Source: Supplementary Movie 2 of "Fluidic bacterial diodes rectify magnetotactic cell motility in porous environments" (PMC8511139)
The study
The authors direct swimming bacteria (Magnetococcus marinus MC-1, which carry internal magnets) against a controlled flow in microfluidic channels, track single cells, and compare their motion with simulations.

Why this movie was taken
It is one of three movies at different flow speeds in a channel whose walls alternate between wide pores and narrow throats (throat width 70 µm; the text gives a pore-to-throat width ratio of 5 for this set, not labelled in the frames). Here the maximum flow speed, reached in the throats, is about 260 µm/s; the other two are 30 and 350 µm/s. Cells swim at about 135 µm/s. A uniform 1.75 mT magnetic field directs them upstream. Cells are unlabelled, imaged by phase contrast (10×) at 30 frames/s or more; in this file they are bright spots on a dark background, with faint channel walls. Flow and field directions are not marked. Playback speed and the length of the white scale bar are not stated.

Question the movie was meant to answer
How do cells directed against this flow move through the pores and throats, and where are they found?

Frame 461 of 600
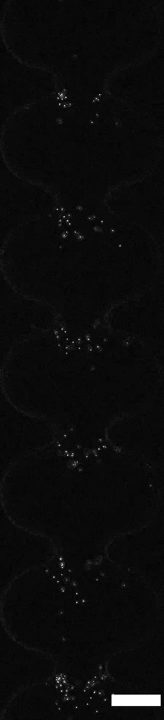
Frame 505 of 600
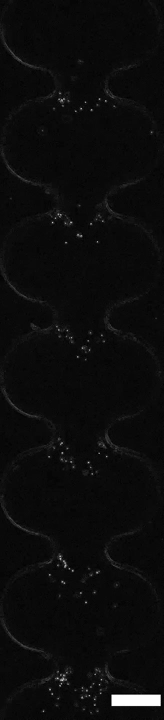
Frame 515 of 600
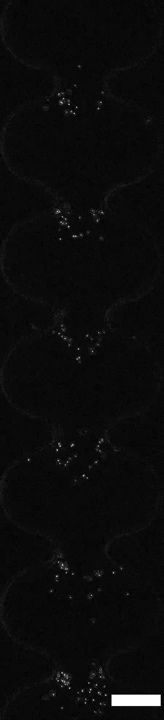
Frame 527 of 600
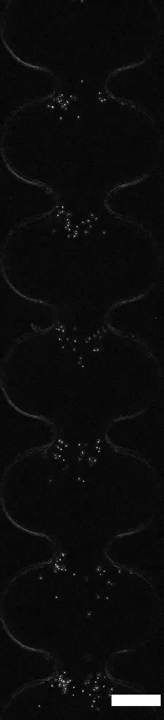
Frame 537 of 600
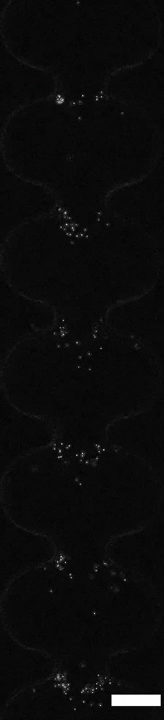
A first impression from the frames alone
Defocused bacteria climb upstream past the throat's peak flow, then are lost when they drift into the core. Seen: faint, defocused cells leave a crowd and pass the narrowest part. One reached about 45 µm beyond it at the first throat (419-535) before being swept back. Another was swept back at the third throat (402-441), and a third was still upstream of that throat at the end (541-599). No cell completed a passage. Established: flow slows toward all solid surfaces, including floor and ceiling. Inference: a thin slow layer is a partial upstream route, so the in-plane speed criterion (swimming slower than throat flow) does not fully set the barrier. Rare full passages could be missed because these cells are faint.

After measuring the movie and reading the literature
Out-of-focus bacteria slip past the flow barrier
In a flow too fast to swim against at the channel centre, a few magnetic bacteria still move upstream past the narrow throat while out of focus and are nearly all seen to be washed back; none was proven to get through.

What cannot be tested comes first: the movie has no depth measurement, so where the climbing cells are in height is inferred from blur, and no cell was proven to pass a whole throat and pore.

Magnetotactic cells steered against a flow that outruns them should stop at each throat and circle just downstream. Most do. All three climbs named by the first reader are real, reaching 30, 23 and 23 pixels past the narrowest point: 54, 41 and 41 µm by channel period, or 40, 31 and 31 by visible throat width. Similar arches occur in all six throats. In 12 hand-picked tracks, 9 were clearly brighter and 9 smaller coming down, and all 12 ended nearer the midline. Three showed no brightening. Thus most, not all, climbers advance away from the focal plane and return to it as they are lost. Five to nine percent of detections in the crowd are dim, against 89% just past the throat; this is not noise-corrected, though empty-lane background is about eight times lower. Movie 3 repeats it weakly, with two tracked climbs; Movie 1 shows no change of dim fraction with height.

The reader proposed a slow layer near floor and ceiling. My 3D flow model, with the paper's motility values, says slowness alone is insufficient: only cells released in corners climbed more than 14 µm (31% of 400), none from floor centre, side wall or core. Corner climbers then returned to midline and mid-height within half a second, as the refocusing suggests.

Several results speak against this. Freely released model cells never reached corners. Off-centre starts are weak evidence, because the crowd itself is off-centre. Three of 12 peaked near the midline, and observed climbs are longer than the model typically gives. Surface attraction, unmodelled, could rescue the floor version. Flow drops are unlikely because cells fall in one throat while rising in another, but core fall speed was lowest during the throat 1 climb (9 readings), so a contribution there is not excluded.

The paper simulates two dimensions and states the gate as swimming speed against peak flow; its tracks and densities end at the throat, and escape is near zero. It does not mention these excursions. Upstream swimming along slow surfaces, perhaps aided by corners, is known for E. coli. What is left is a modest new case: partial climbs of steered MC-1 past the diode's gate. 3D tracking, or channels of other heights, would decide the cause and whether any get through.

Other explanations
1. Slow layer along floor or ceiling, the reader's version (about 25%). For: slow flow; three peaks near the midline while still dim. Against: 0 of 400 simulated floor-centre cells exceeded 14 µm, but surface attraction was not modelled.

2. Fast swimmers at mid-height (about 7%). Against: climbers are defocused; at 160 µm/s mid-height starts still lose ground. Speed variation probably adds to corner climbing.

3. Flow drops (about 6%). Against: cells fall in throat 3 (f419-441) while one rises in throat 1; common crowd position is equal during climbs (0.09 vs -0.02 px). For: throats 3 and 4 correlate at 0.41, and core fall speed was lowest in f420-480 (1.15 vs 1.34-1.62 px/frame), during the named throat 1 climb, though from only 9 readings. Pressure was not recorded.

4. Upstream cells turning at the throat mouth (about 5% as the general cause). True of some bright throat 4 tracks (f321-393, f395-465). Cannot be excluded for the 3 of 12 first seen at 11-21 px.

5. Artefact (about 2%). The three named cells are visible by eye.

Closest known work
Nearest opened: PMC6668461 (passages read; E. coli surface rheotaxis). It says no-slip surfaces ease upstream swimming because counterflow is weak there, detached cells are rinsed down faster, and sharp corners might promote upstream swimming (citing Figueroa-Morales 2015 and Altshuler 2013; neither opened). Same: slow-wall route and loss on leaving it. Left as new: its appearance in magnetically steered MC-1 at the throats of this diode, with loss of focus going up and return coming down.

PMC8511139 (opened; source): same system; does not report it.

PMC9365388, PMC12045620: abstract openings only, not opened; confined magnetotactic bacteria, no opposing flow mentioned there.

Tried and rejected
First Stokes solve diverged. Free-running 3D and 2D models gave no climbs. Model check: all 200 pass at 30 and 120 µm/s, none at 180 or 260. Negative-image noise control was invalid for detections; as tracks it gave 14 against 36, so faint short tracks are not secure by detector alone. Long automatic tracks swap identities in the crowd. Frame-rate calibration was ambiguous, so no µm/s are given. Literature searches found no report of this event.

